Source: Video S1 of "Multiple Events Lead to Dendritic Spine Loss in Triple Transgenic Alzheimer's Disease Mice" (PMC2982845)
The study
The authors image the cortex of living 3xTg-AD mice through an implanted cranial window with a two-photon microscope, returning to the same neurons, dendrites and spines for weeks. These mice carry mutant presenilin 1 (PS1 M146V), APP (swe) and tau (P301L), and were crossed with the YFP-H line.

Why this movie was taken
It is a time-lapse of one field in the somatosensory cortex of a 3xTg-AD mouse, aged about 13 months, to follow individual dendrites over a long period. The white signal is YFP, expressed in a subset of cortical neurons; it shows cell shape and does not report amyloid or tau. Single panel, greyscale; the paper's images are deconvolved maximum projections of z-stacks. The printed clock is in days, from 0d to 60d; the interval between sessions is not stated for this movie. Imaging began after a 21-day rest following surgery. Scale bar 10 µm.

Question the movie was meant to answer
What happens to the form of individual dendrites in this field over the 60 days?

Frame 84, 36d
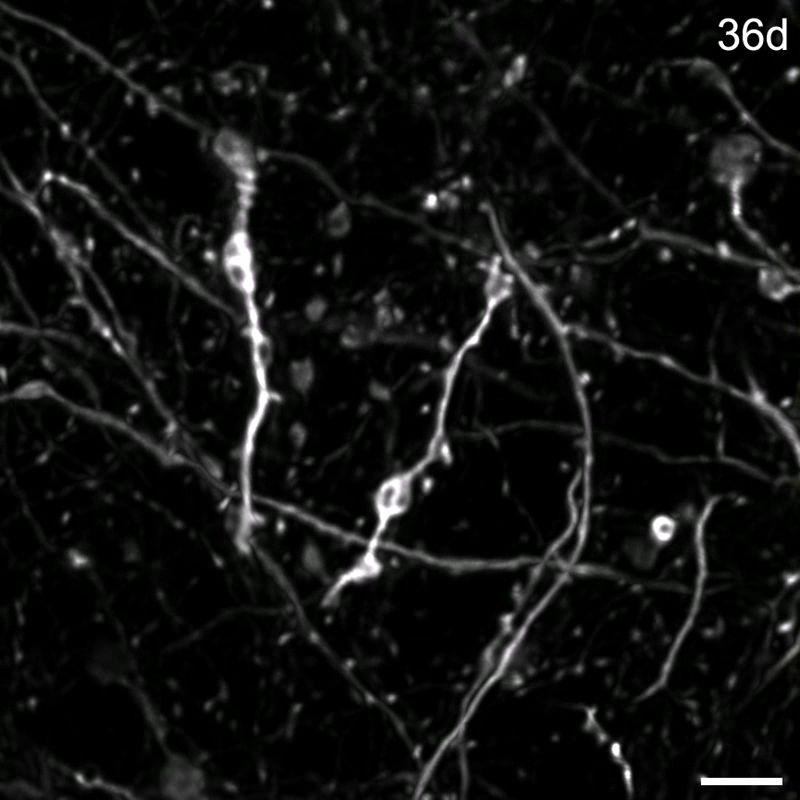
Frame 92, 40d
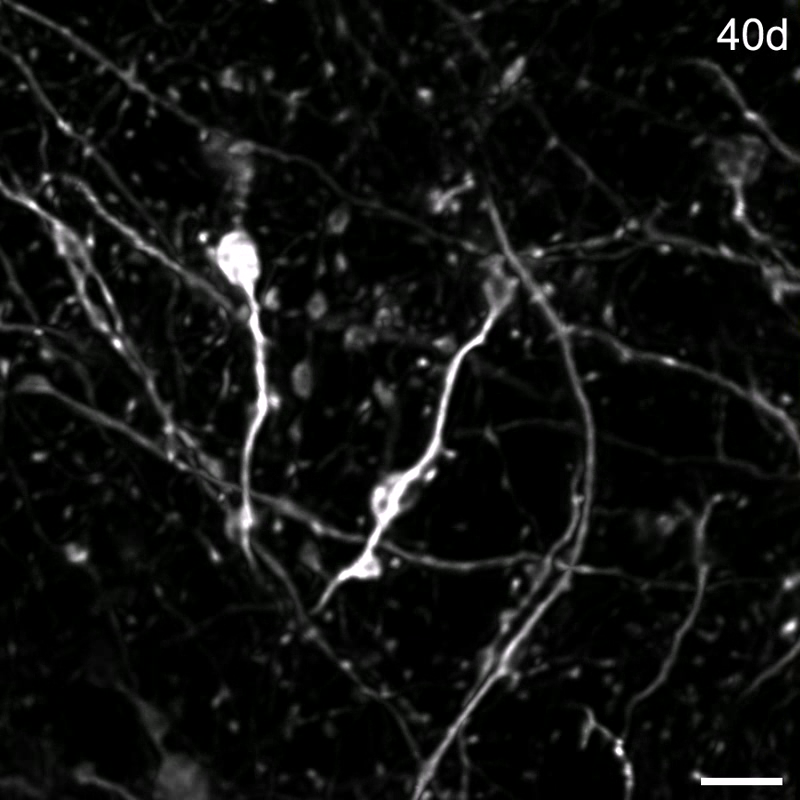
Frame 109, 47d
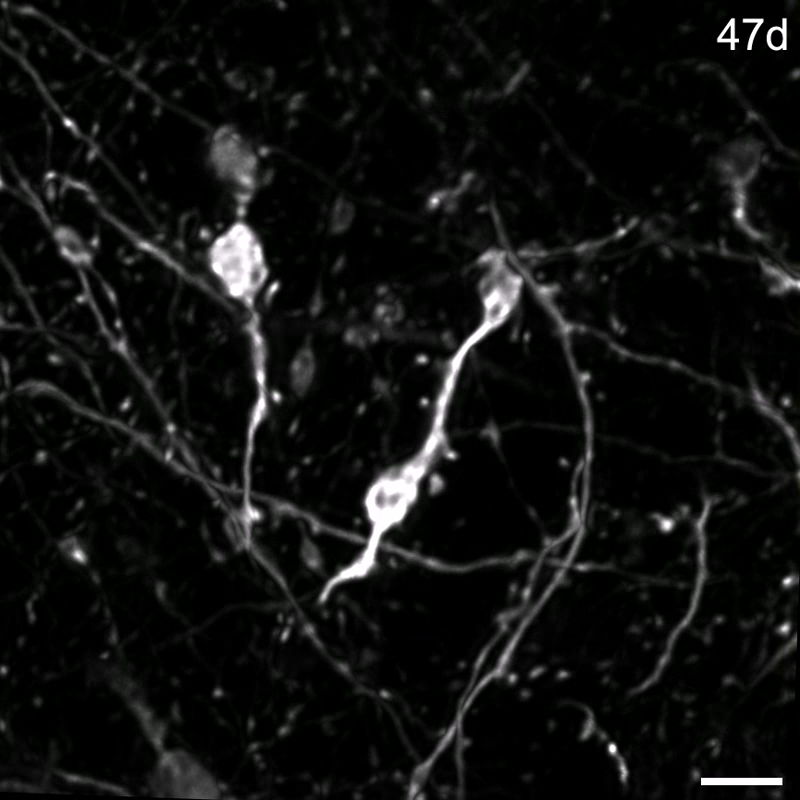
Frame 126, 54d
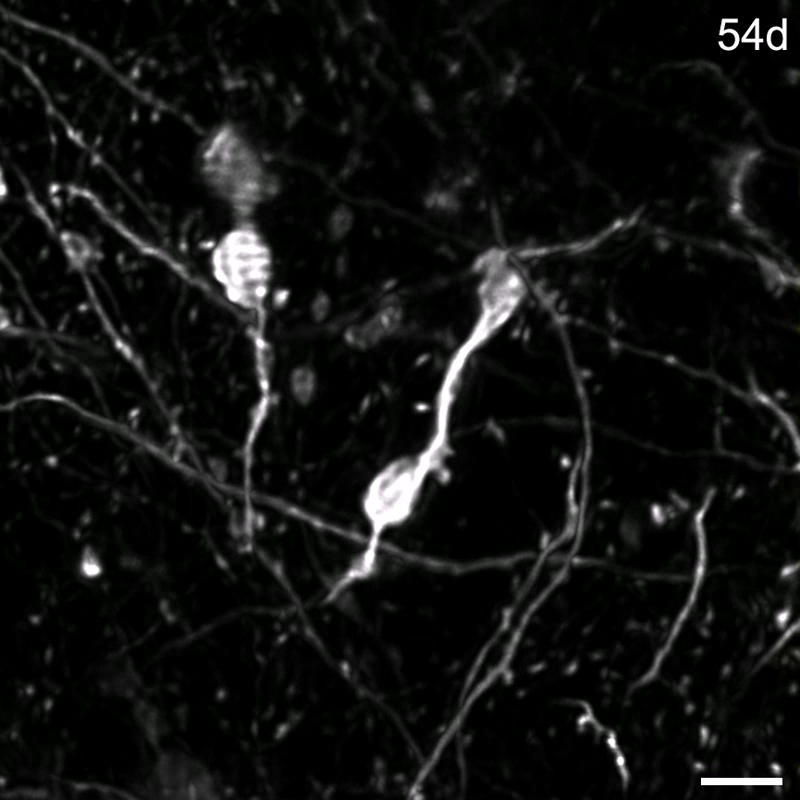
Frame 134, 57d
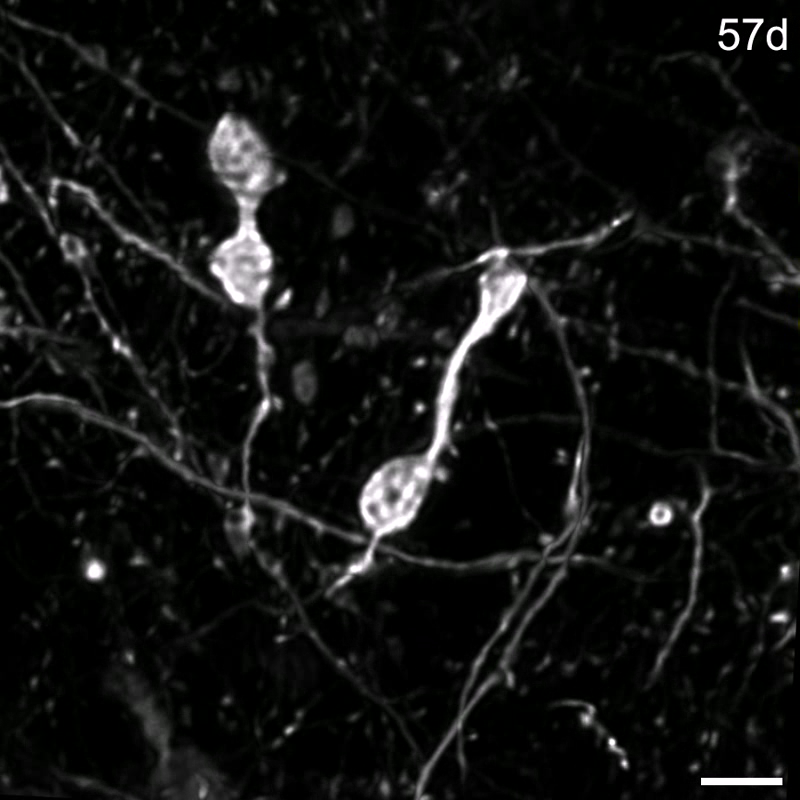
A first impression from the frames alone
Switch from reversible fluctuation to lasting growth in two neurites at about the same time. Seen: until about day 36 swellings form and shrink within days. From about days 36 to 43 the main bulbs on both neurites stop emptying and stay or grow to 7-8 µm by day 60. Inference: a threshold may exist beyond which clearance fails. Near-synchrony in separate neurites could mean a shared parent cell or shared local trigger, or be coincidence with only two cases.

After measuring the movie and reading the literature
Dendrite bulbs wobble, then grow; no proven switch
In one field of one mouse, two swellings on nerve-cell branches stayed small and slightly variable for about a month and then enlarged to about 8 µm, but only 3 of the 5 swellings that passed 4 µm kept their size, so a shared, irreversible switch is not shown.

The movie asks what becomes of individual dendrites over 60 days in an Alzheimer-model mouse. The first reader proposed that swellings on two dendrites stopped being reversible at about the same time, perhaps on crossing a clearance threshold.

What cannot be tested comes first: one projected movie of one mouse gives no true volumes, parent cells or measure of clearance, and sessions are 3-4 days apart. The test for a common break is inconclusive: not rejected at two brightness thresholds, marginally rejected at two.

What is seen: in 2 of 2 main bulbs, diameter stays at or below 3.6 µm to day 33 and then grows, to 8.5 µm on the kinked dendrite and 7.6 µm on the upright one. Brightness does not explain it, since a non-swollen dendrite dims while the bulbs brighten. The earlier ups and downs are weaker than described. Their largest steps are 1.0-1.1 µm, while normal shafts measured the same way fall by up to 0.7-0.8 µm, and the kinked bulb never empties after day 8.

A switch is not established. The kinked bulb fits a smooth exponential at least as well as a break. The upright one follows an S-curve centred near day 38, which does show real acceleration, but it levels off after day 47 while the other keeps growing. Simulation shows these fits pick the right form only 70-81% of the time.

Irreversibility is not general. Of five sites that passed 4 µm, three held and two shrank: a right-edge bulb from 5.7 to 2.2 µm in one interval, and the upright dendrite's upper bulb from 7.0 to 5.8 µm. Both are imperfect witnesses, one at the image border and one dim, and either could have moved out of the imaged depth. Against my reading, falls of more than 0.5 µm were rarer above 4 µm (2 of 23 intervals) than at 2-4 µm (12 of 54), which fits a graded, size-related persistence.

The source shows the kinked dendrite session by session and reports progressive volume increase. Its average curve has no obvious break at days 36-43, though averaging could hide one. Figures 4 and S1 do not address the question. The nearest paper I opened, on axonal dystrophies at plaques, already reports growth and shrinkage and longer life of larger swellings. What remains is a small dendritic example of that behaviour. The cause, including any part played by Aβ or tau in these bulbs, is untested. Per-bulb volumes from the original stacks of all four mice would settle it.

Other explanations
1) Size threshold beyond which swelling does not reverse (about 15%). For: 3 of 5 sites above 4 µm, including both main bulbs, held; fewer falls above 4 µm (2 of 23 against 12 of 54). Against: 2 of 5 shrank, one from 5.7 to 2.2 µm. Caveat: Redge touches the image border and Utop is dim and threshold-sensitive, so loss from the imaged depth is possible for both; neighbours of Redge moved only 2-4 px and kept correlation 0.76-0.78, which argues against lateral drift only.
2) Shared trigger or parent cell (about 10%). For: both main bulbs pass 4 µm for good at about d36-43; a common break at d29-33 is not rejected at T45/60. Against: marginally rejected at T75/90, different growth shapes, uncorrelated differences, and only two bulbs. Somata are out of the field: untestable.
3) Artefact of display, focus or projection (about 5%). For: saturation, striping, and early fluctuations close to control-shaft noise. Against: the late growth of K and U holds at T30-90 while controls dim.
4) Window or laser damage: the authors exclude it from normal neighbours and from unimaged slices; not testable here.

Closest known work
Nearest: PMC5296955 (opened). Two-photon imaging of axonal dystrophies near plaques: they 'did not grow continuously; indeed their volume grew and decreased over time'; larger ones live longer (r = 0.50), yet large ones also shrink, vanish and re-form. Same: fluctuating size, size-related persistence. Differs: axons, at plaques, amyloid-only mice. Left as new: only that similar fluctuation can be read at a few dendritic bulbs in a 3xTg-AD mouse, in a cortex the authors say has no plaques.
PMC2982845 (source, opened): same bulbs, progressive enlargement; no per-bulb timing.
PMC9729106 (opened at passages): axonal spheroids in 5xFAD stable for months; most grow, a substantial number shrink or disappear.
PMC2687427 (opened at passages): plaque-linked dystrophy size over four weekly sessions, no significant session-by-treatment effect.
PMC7750631 (abstract only): human dendritic dystrophy in primary age-related tauopathy, no time course.

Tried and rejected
Unrestricted hole filling gave false 10-19 µm diameters where crossing dendrites enclose dark background; replaced by limited filling. Summed intensity kept as secondary only (saturation). 'Onset of permanent exceedance' was too threshold-dependent for U (d4-33). The lower-left structure (BL) and the top-right bulb (TR) are too dim and threshold-sensitive to count. One control window (shaft2) is contaminated by a crossing dendrite and the others carry falls of 0.3-0.7 µm at T60, so small early changes were down-weighted. A single step fits worse than smooth forms for K and U. The size-against-shrinkage count pools repeated intervals of the same sites, so no p-value is claimed.

